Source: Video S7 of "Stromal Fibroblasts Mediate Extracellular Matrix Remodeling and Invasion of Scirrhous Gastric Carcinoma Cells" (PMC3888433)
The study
The authors culture human scirrhous gastric carcinoma cells (line 44As3) together with fibroblasts from a patient's gastric tumour (CaF37) on a layer of 3D Matrigel. They film how the two cell types behave and test what inhibitors do.

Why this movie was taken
It is the coculture with dasatinib (10 µM), an inhibitor of Src and Abl kinases; companion movies show the solvent control (DMSO) and a Rock inhibitor (H1152). 44As3 cells were labelled with CellTracker Green, and CaF37 cells with CellTracker Orange (shown red). These dyes mark cell identity, not activity, and brightness varies from cell to cell. Fluorescence is overlaid on a grey transmitted-light image. Single panel, one field. Images every 5 min for 14 h 45 min (178 frames). No clock or scale bar is visible in the frames seen, and the scale is not given. Nothing in those frames names the treatment; it comes from the caption and file order.

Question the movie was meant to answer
In the presence of dasatinib, how do the two cell types move, change shape and contact or arrange themselves relative to each other over time?

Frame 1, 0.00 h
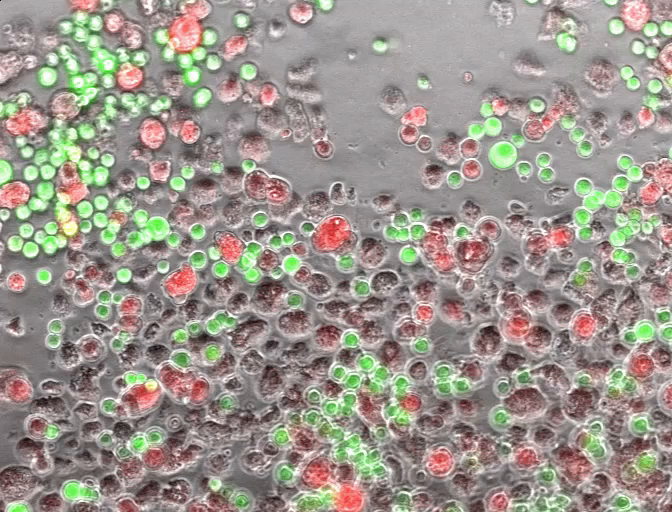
Two cell types that cooperate in scirrhous gastric cancer have been placed together on a soft, laminin-rich gel, and neither has yet built a visible structure. The CellTracker Green-labelled 44As3 carcinoma cells are small, smooth spheres, single or in loose clumps. The CellTracker Orange-labelled CaF37 fibroblasts are larger and more granular, and many carry little dye, so the dim, grainy cells between the bright ones are probably fibroblasts too. Where both dyes coincide, cells most likely overlap in depth.

Fibroblasts on such gels normally grip the matrix through integrins, extend actin-driven protrusions, and pull on the matrix and their neighbours with myosin. Src relays integrin signals and drives adhesion turnover, while Abl helps shape actin protrusions. Dasatinib blocks both kinases, and at 10 µM probably others, including PDGF receptors. The experiment therefore asks whether fibroblasts can still spread, move and gather the carcinoma cells without this signalling.

For now nearly all cells are rounded, with only a few irregular or bleb-like outlines and no long processes. They are crowded in some areas and sparse in others, which probably reflects seeding. Rounding is expected of freshly plated cells, so it cannot yet be credited to the drug; existing clumps may simply have settled together.

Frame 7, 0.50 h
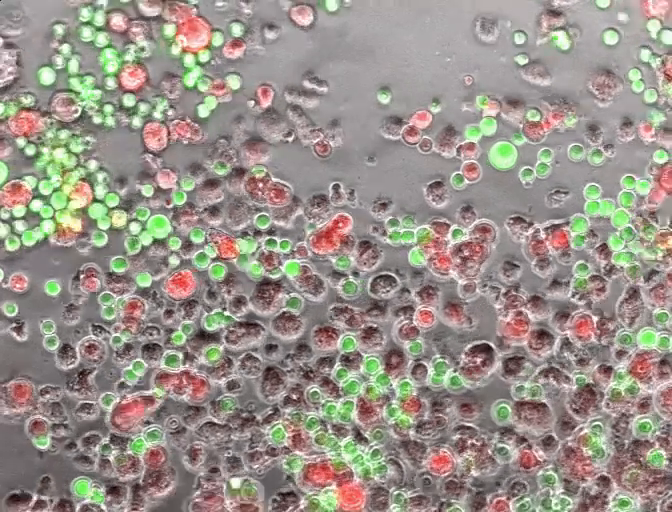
The fibroblasts are active but not spreading: they remodel their rounded bodies within minutes without putting out long processes. One brightly labelled CaF37 cell near the middle goes from a compact body to a two-lobed one, another toward the lower left becomes a smooth, elongated sausage, and two neighbours in the upper left close the gap between them and touch. Smooth lobes without thin leading edges suggest cortical actomyosin squeezing the cell, a mode that may need less Src-driven adhesion turnover. Rock probably still works here, but these frames do not test it.

The 44As3 cells stay spherical. In the left-hand group they pack more tightly and overlap around fibroblasts, while single cells elsewhere shift only slightly. With no protrusions visible on them, they are more likely being carried, by fibroblast pulling, cell–cell adhesion or settling into dips in the soft gel, than crawling. Half an hour is too early to blame dasatinib for the missing processes.

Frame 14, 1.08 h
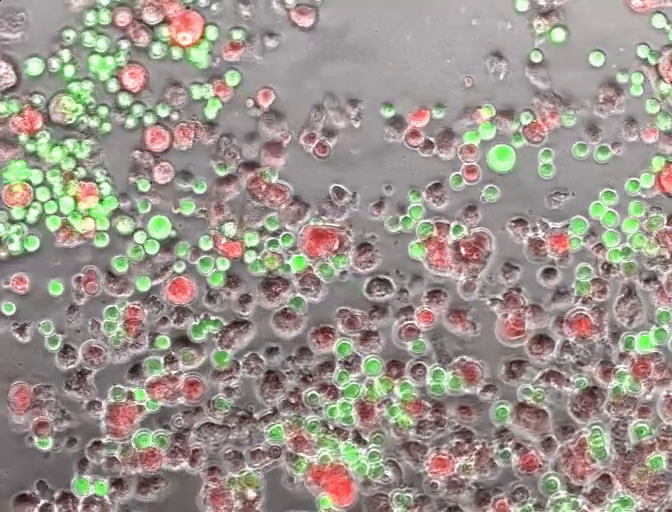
The fibroblasts are cycling through shapes without holding them. The bright CaF37 cell near the middle keeps its side lobe for most of the interval, then pulls it in by about 1.0 h and becomes compact. The elongated cell at lower left shortens early into a blunt, irregular body, so both shapes noted at 0.50 h were transient. A lobe that is put out and withdrawn suggests cortical contraction without adhesions firm enough to anchor it. Weak Src-dependent adhesion would fit, but so would ordinary early attachment to a soft gel.

Contacts change locally. Two bright fibroblasts near the lower edge now look like one continuous mass, from close adhesion or overlap rather than demonstrable fusion. In the lower left, several 44As3 cells come to sit against one fibroblast's flank, still spherical, which favours passive capture or pulling over crawling. Elsewhere the carcinoma groups mostly shuffle in place and the sparse area stays open: there is contact, but no field-wide gathering yet.

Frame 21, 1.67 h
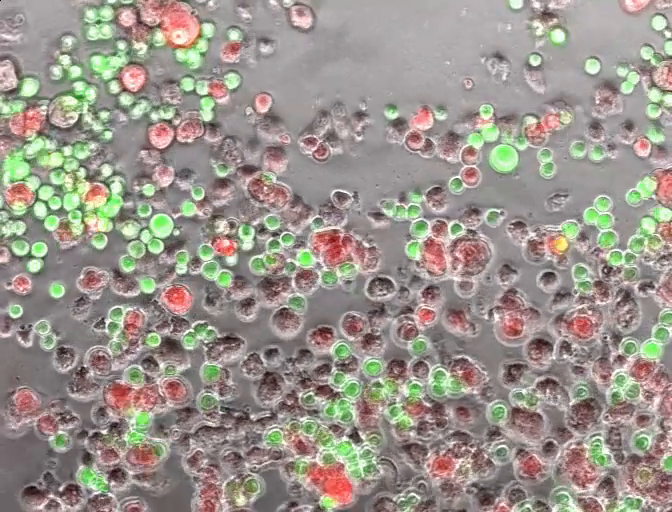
The fibroblasts can still move their whole bodies and join neighbours despite staying rounded. In the lower left, a large bright CaF37 cell travels about one body width between roughly 1.2 and 1.5 h, docks against two other labelled fibroblasts to make a row, then stays there. It shows no long leading process, so cortical contraction and pulling through cell–cell contacts probably drive the move.

The 44As3 cells that lay between these fibroblasts first overlap the moving cell's flank, then end up on its other side, beside further carcinoma cells. They change places as the fibroblast passes, which suggests displacement or dragging rather than independent crawling, though active movement is not excluded.

The central CaF37 cell becomes irregular again and presses against granular neighbours. Toward the right, one fibroblast abruptly shows both dyes from about 1.5 h; a carcinoma cell overlapping in depth is likeliest, and engulfment cannot be judged. Contacts are being rearranged locally, while the sparse region remains open.

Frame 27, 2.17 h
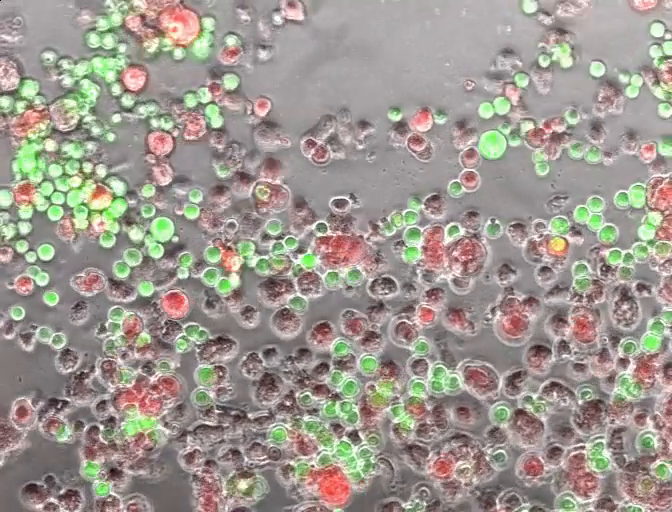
The fibroblasts are now tightening contacts they have already made. In the lower left, the three CaF37 cells that docked into a row stay linear until about 1.8 h, then draw in over roughly 15 min into a compact cluster. The 44As3 cells hanging below them as a loose column end up bunched against the cluster's underside, losing much of their separate outlines. This looks like contraction passed through cell–cell adhesions, with the carcinoma cells pulled in as cargo. Actomyosin tension thus seems to persist under dasatinib, although gel deformation could also help draw cells together.

The central fibroblast pair also merges into a more continuous mass, and the upper-left 44As3 cells pack more densely. Other fibroblasts remain solitary: one brightly labelled cell between these groups goes from angular to nearly spherical, suggesting weak matrix grip. No long processes bridge the groups and the open region persists, so gathering remains short-range.

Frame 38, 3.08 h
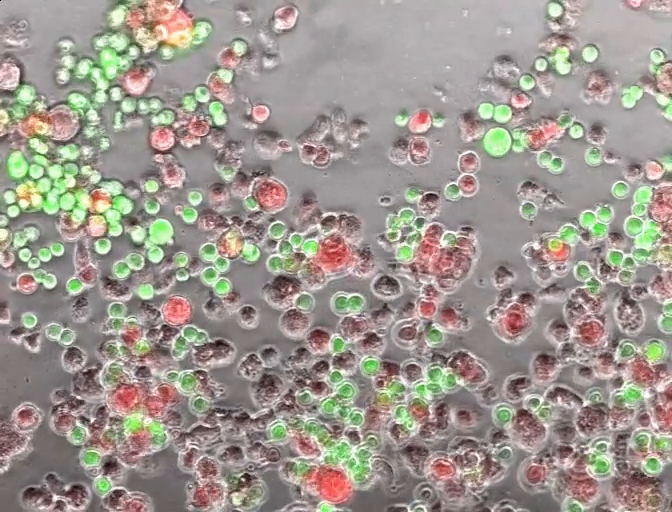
A fibroblast can still polarise and extend a process under dasatinib. Below the left-hand carcinoma group, a weakly labelled CaF37 cell that was short and two-lobed at 2.17 h forms a pointed tip by about 2.3 h. It lengthens this into a tapered extension, which swings round and by 3.08 h reaches toward the group's lower edge. This is the first clear process, so full spreading is not universally blocked; probably some actin-driven protrusion persists despite Src/Abl inhibition. Whether the tip grips matrix or cells is not resolved.

Cluster tightening also continues: right of centre, two adjacent fibroblasts draw into one scalloped mass by about 2.7 h, with 44As3 cells along its flank, consistent with contractile cell–cell adhesion. Near the left-hand group, an irregular fibroblast becomes compact around or over a carcinoma cell from about 2.7 h; overlap and engulfment cannot be separated. The 44As3 cells remain spherical, and the sparse region stays open.

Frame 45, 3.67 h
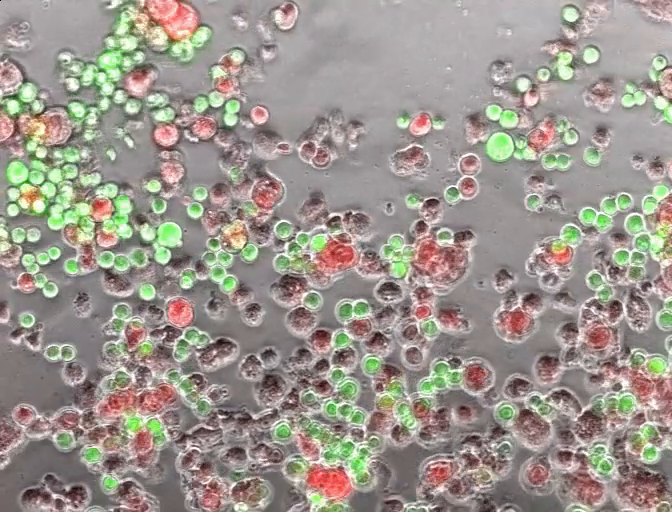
The fibroblast that extended a process now appears to use it to pull itself in, and it tows a carcinoma cell with it. Below the left-hand carcinoma group, its tip stays at the group's edge while the process shortens and thickens, and from about 3.3 h its body moves up to the group. Body advance toward a stationary tip implies that the tip had gripped cells or matrix there, so protrusion, attachment and contraction can still work in sequence under dasatinib, though slowly and over a short distance. A 44As3 cell attached to the fibroblast's rear stays there and travels more than its own diameter toward the group while remaining spherical, the most direct sign so far that a carcinoma cell can be carried as cargo.

Contraction also continues in clusters. The fibroblast mass right of centre smooths from scalloped to rounded, and the 44As3 cells on its flank gather into a tighter bunch. Above it, two granular, weakly labelled cells draw into one compact body by about 3.6 h.

Most 44As3 cells remain spherical. In a gap within the left-hand group, a few small, slender 44As3-labelled bodies appear; they could be fragments or deformed cells, so they are not evidence of invasion. The sparse region stays open.

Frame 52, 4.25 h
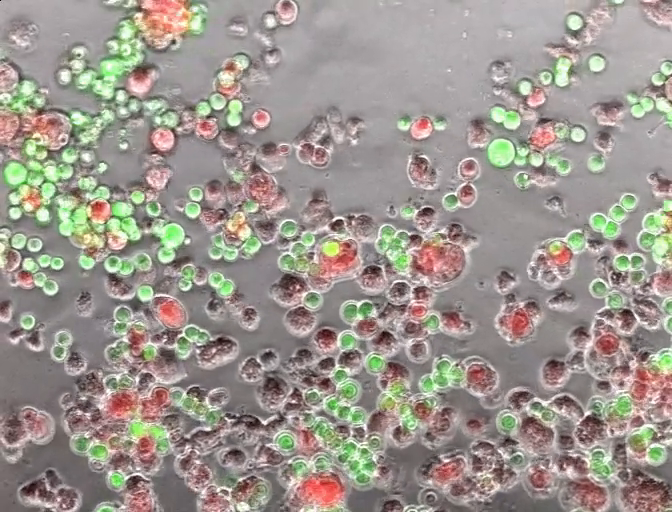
The fibroblasts keep drawing carcinoma cells onto themselves, and a solitary one shows that rounding is reversible. In the central cluster, a 44As3 cell at the edge of the bright CaF37 mass shifts onto it by about 3.8 h and stays there, still spherical. In the uppermost left cluster, a two-lobed fibroblast mass compacts while flanking 44As3 cells come to overlap it. Contraction through cell–cell adhesions probably brings them together; overlap in depth cannot be told from engulfment. The fibroblast that had pulled itself to the left-hand group retracts its trailing body into the group's lower edge, completing its entry.

Below that group, the bright solitary CaF37 cell that rounded up earlier stays round until about 4.1 h, then becomes lemon-shaped within roughly 10 min, with a point toward the group. Such speed fits cortical repolarisation, perhaps with a new attachment at the point, but its body has barely advanced. Most 44As3 cells remain round, and the sparse region stays open.

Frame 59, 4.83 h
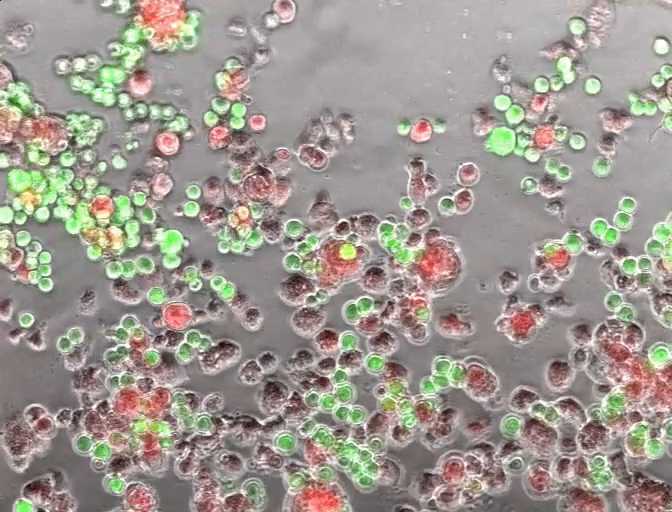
The fibroblasts are still protruding and contracting, but only some of their shape changes last. The solitary CaF37 cell that became lemon-shaped loses its point by about 4.4–4.5 h and rounds up again with little advance, so the possible new attachment I suggested earlier either failed or never formed.

In contrast, a weakly labelled, probable fibroblast that stood apart between the sparse region and the central cluster is polarising toward that cluster. It becomes bullet-shaped by about 4.5 h and lengthens by nearly half by 4.83 h. Its inner end advances until the gap to the cluster has almost closed, while its outer end hardly moves and narrows into a blunt neck. Growth from one end with the other held in place suggests a cell extending toward neighbours with its rear still attached, so directed elongation can persist under dasatinib.

In the central cluster, the 44As3 cell at the edge of the CaF37 mass shifts further over its body, still round, as expected for carried cargo. Near the right edge, a bright fibroblast that stood apart becomes nearly continuous with a neighbouring mass by 4.83 h. Beside the upper-left fibroblasts, 44As3 cells bunch into a tighter cluster. Contractile tension through cell–cell contacts probably drives these local gains, while the sparse region remains largely unbridged.

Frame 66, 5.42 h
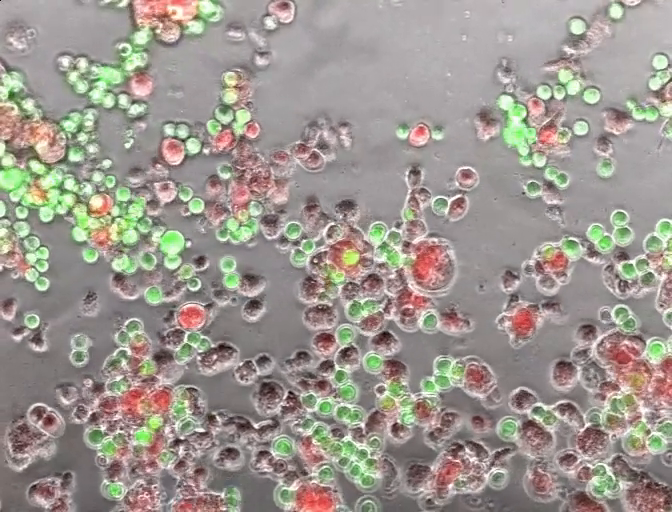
The fibroblasts are both breaking and making contacts, and one completes a move onto the central cluster. The granular, probable fibroblast that was extending toward that cluster touches its outermost cell by about 4.9–5.1 h and becomes continuous with it by 5.42 h. Its rear is left behind as a knobbed stalk pointing into the sparse region: a trailing end that has not yet let go, rather than a process exploring the open gel. Elongation, contact and slow rear release can therefore still occur in sequence under dasatinib.

Beside the upper-left group, a chain of 44As3 cells parts between about 5.0 and 5.2 h: one section bunches back, and the other gathers on a bright CaF37 cell. Unequal pulling could break weak carcinoma–carcinoma adhesions. Nearby granular fibroblasts join into a column reaching the cluster above, probably through contractile contacts.

On the right, an unusually large, bright 44As3 cell loses its smooth outline from about 4.75 h, when small blebs appear on its surface. By 5.0 h it presses against a pair of round 44As3 cells that already lay beside it, and together they look like one lobed, elongated mass. Blebbing and overlap explain this better than invasive protrusion.

The solitary CaF37 cell shifts less than one body width while staying round. The sparse region remains unbridged.

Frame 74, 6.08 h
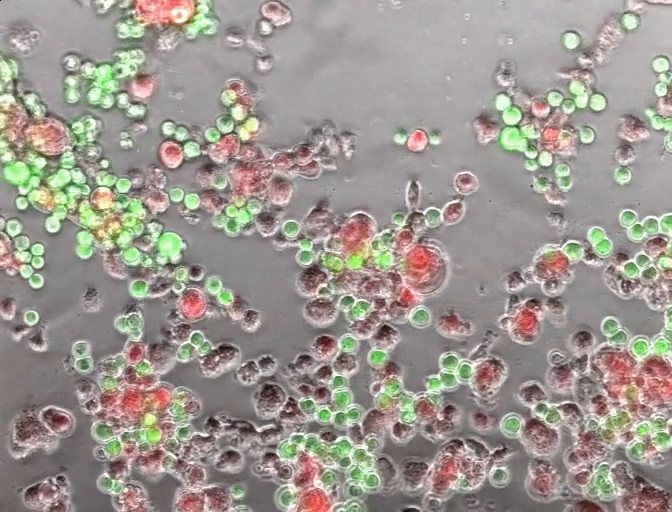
The fibroblasts are pulling neighbouring clusters together while remaining mostly rounded. In the centre, the two bright CaF37 masses move closer and the 44As3 cells between them pack into a tighter band, consistent with contraction passed through cell–cell contacts. The very bright 44As3 cell that had shifted onto one mass now lies at its lower edge as the fibroblast moves past, which favours reversible overlap over engulfment for that cell. Granular fibroblasts to the left also draw into a more continuous bridge by about 6.0 h.

On the right, the lobed 44As3 mass separates by about 5.6–5.75 h into the large bright cell and the round pair that had lain beside it before. The cell count is unchanged, so this was transient crowding and blebbing, not division; the large cell keeps a ragged surface. At the lower edge of the left-hand group, another 44As3 cell is replaced by smaller bodies by about 6.2 h, from division or fragmentation.

Below that group, two 44As3 cells come close to the solitary CaF37 cell, which edges toward the group without elongating. The trailing stalk of the fibroblast that joined the central cluster loses its knob and draws in to a slender loop. Lower right, a stiff, thin process rises beside a granular fibroblast between about 5.8 and 6.1 h but reaches no partner. The sparse region remains unbridged.

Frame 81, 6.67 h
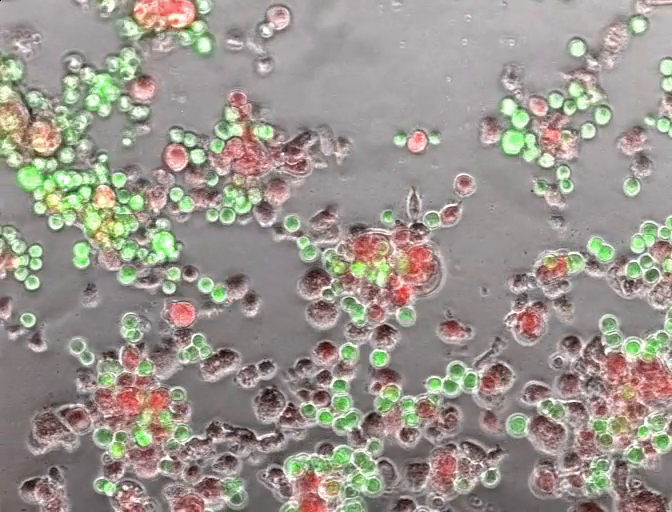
The fibroblasts are now merging clusters into larger mixed aggregates. In the centre, the two CaF37 masses, still separated by a band of 44As3 cells at 6.33 h, close up by about 6.6 h into one lobed body, with round carcinoma cells lodged between and over them. To its left, the fibroblast column shortens as its top cell is drawn down. In the lower left, a large granular fibroblast pair moves up against the neighbouring cluster without a visible long process. This suggests that contractile pulling through cell–cell contacts persists under dasatinib.

The solitary CaF37 cell does the opposite. After about 6.5 h it moves away from the two 44As3 cells and the left-hand group, then becomes angular with short lateral points. Its earlier approach was therefore not a lasting capture, and carcinoma contacts can be lost.

In that group, one large, bright 44As3 cell becomes lobed by 6.67 h; blebbing, division or deformation are all possible. On the central cluster, the tip of the newly arrived fibroblast's trailing loop draws slowly inward, as expected of a rear that has released the gel. The sparse region remains unbridged.

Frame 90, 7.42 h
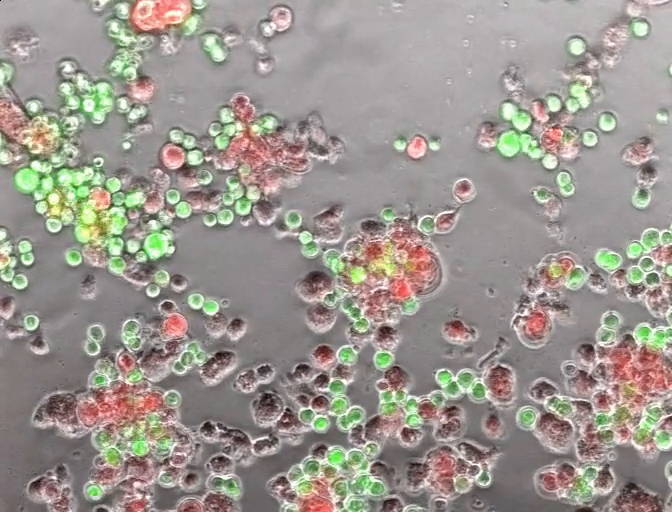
The fibroblasts are consolidating their aggregates, and the one that joined the central cluster finishes pulling in its rear. Its trailing loop facing the sparse region narrows to a spike by 6.92 h, then shortens to a stub by 7.42 h. Like the earlier fibroblast that entered the left-hand group, this cell advances, attaches and then retracts its tail, but the retraction alone takes more than two hours. Slow rear release would fit weak Src-dependent adhesion turnover, although a soft gel could have the same effect. On the same side, a thin tether joins a teardrop-shaped fibroblast on the cluster to a separate round cell that it had touched earlier; the tether has been drawn out as the cluster pulls the teardrop cell away.

In the lower left, CaF37 cells and the granular pair draw into one broad band, mainly after about 7.2 h, with round 44As3 cells bunched beneath it. Contraction through cell–cell contacts probably still drives this merging. The solitary CaF37 cell loses its lateral points, rounds up and shifts slightly toward that cluster, so its angular shape was transient. From about 7.2 h a small dark bulge grows on its side facing the left-hand group.

In that group, a large 44As3 cell keeps changing its surface lobes without visibly dividing, which favours blebbing.

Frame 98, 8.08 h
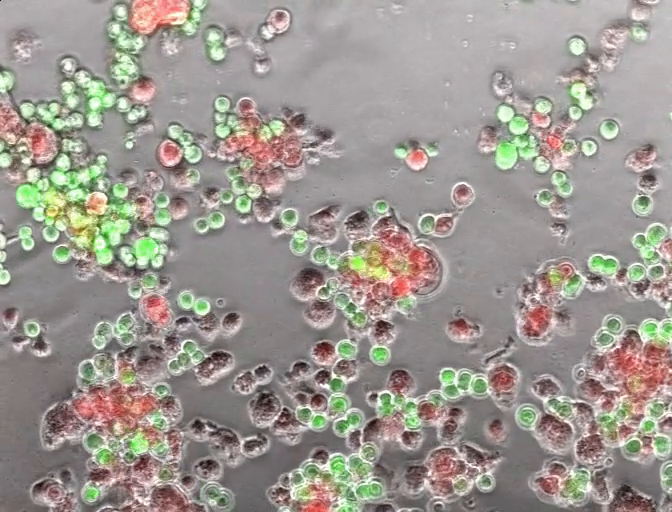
The fibroblasts can move by lobes rather than long processes, even under dasatinib. The bulge on the solitary CaF37 cell's side facing the left-hand group enlarges until about 7.67 h while the dye-filled body stays round. The dye then enters the bulge within about 5 min, the cell becomes two-lobed, and it draws into one oval body further forward. By 8.08 h it lies against a 44As3 cell at that group's lower edge. A bulge that forms first and is then filled by cytoplasm suggests pressure-driven, bleb-like movement powered by cortical actomyosin, although growth over about half an hour is slow for a single bleb. This mode probably needs less Src-dependent adhesion turnover. Contact is new and may not last.

At the upper left, a fibroblast bulges over about 15 min into the place of a mixed-dye rosette, and the 44As3 cells there are displaced or hidden beneath it.

The teardrop-shaped fibroblast on the central cluster rounds somewhat, and its tether becomes short and faint without clearly breaking. The outer cell is barely drawn in, suggesting a weak link or an outer cell held by the gel. The sparse region remains unbridged.

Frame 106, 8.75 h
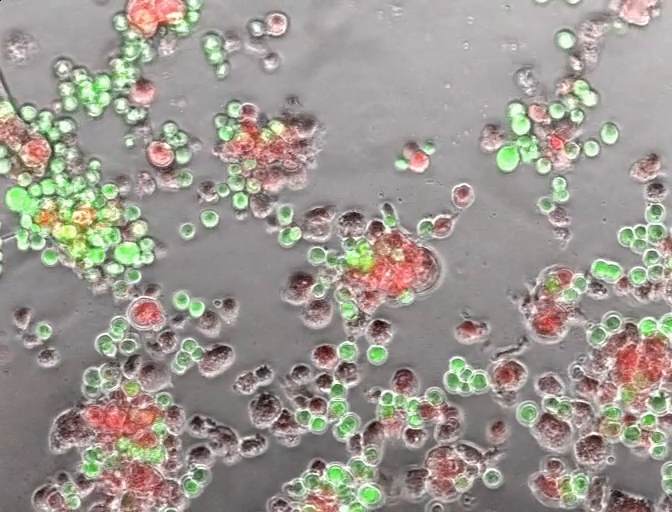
The fibroblasts keep compacting clusters, but a new carcinoma contact fails. The solitary CaF37 cell turns irregular by about 8.5 h, then rounds up with a broad clear rim on one side by 8.67 h. A clear bulge that excludes most of the dye looks like a bleb, supporting the pressure-driven motility I proposed. Its body shifts sideways rather than into the left-hand group, and a gap opens as the group's lower edge draws away. Blebbing without a firm grip would produce little net advance.

On that group's other flank, granular, probable fibroblasts close in by about 8.5 h and become embedded, while two nearby 44As3 cells, left outside, separate.

In the central cluster, the CaF37 cells become more continuous, and 44As3 cells that overlapped them collect at one flank, favouring overlap in depth over engulfment there. A short, granular protrusion emerges beside a 44As3 cell on the cluster's open side from about 8.3 h and still stands at 8.75 h, without reaching a partner. In the lower left, two CaF37 masses close in around a band of packed 44As3 cells, probably through contractile cell–cell contacts. The sparse region remains unbridged.

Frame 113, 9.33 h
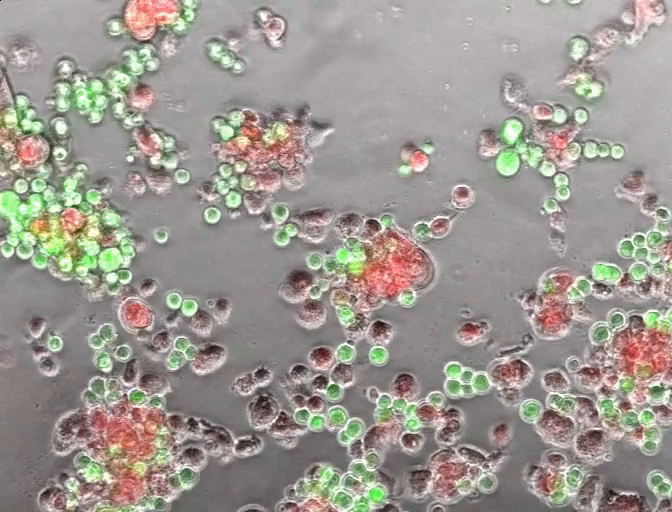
Some fibroblasts now polarise after hours of rounding, so this ability is not abolished under dasatinib. Between the left-hand group and its neighbour, a CaF37 cell stays round until about 8.9 h, then narrows over roughly 20 min into a spindle along a bunch of 44As3 cells. The granular cluster beside it pushes a pointed extension toward the sparse region by 9.33 h, and pointed fibroblast shapes also appear at the upper right. Residual actin protrusion is probably responsible, perhaps anchored on neighbouring cells. Not every protrusion lasts: the short one on the central cluster, which had no partner, is withdrawn by about 9.0 h.

On the right, an isolated 44As3 cell elongates at 8.83 h, pinches into two smaller cells by 8.92 h and then lines up with its neighbour in a row of three. The shape sequence and the extra cell show a division, so at least some carcinoma cells still proliferate.

The lower-left CaF37 masses become more continuous, dispersing the 44As3 band between them. The solitary CaF37 cell keeps its clear rim and stays outside the left-hand group; such persistence weakens my single-bleb reading. The tether beside the central cluster still holds.

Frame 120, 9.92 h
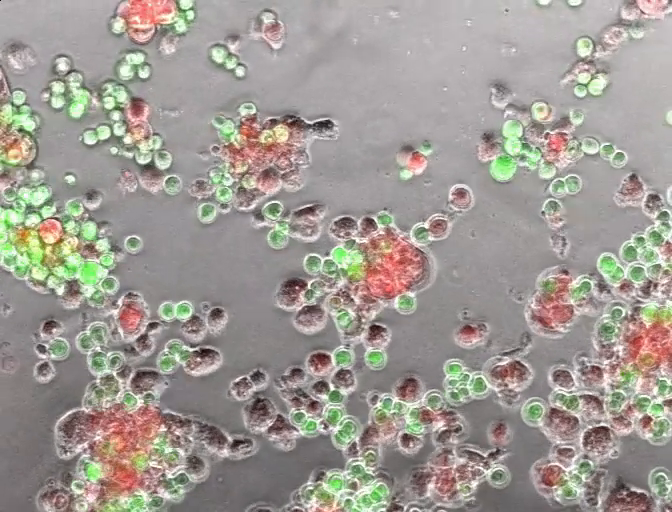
The fibroblasts are pulling on a network whose links do not all hold, so one cluster tightens while others come apart. In the lower left, the granular, probable fibroblasts flanking the CaF37 mass lose their separate outlines and become smooth, continuous arms, one tapering outward, as expected of contraction passed through close cell–cell adhesion. At the upper left, the 44As3 column linking the left-hand group to the fibroblast above it parts by about 9.67 h, stranding a single cell in the gap. Nearby 44As3 cells loosen into smaller bunches, still round, which suggests weak carcinoma–carcinoma adhesion.

Polarity is again mostly brief. The CaF37 spindle beside those cells shortens as a round fibroblast comes against it, and the solitary CaF37 cell turns angular, its clear rim drawn into points. In contrast, the extension facing the sparse region narrows to a knobbed stalk, then thickens into a blunt process by 9.92 h. It persists without bridging the space.

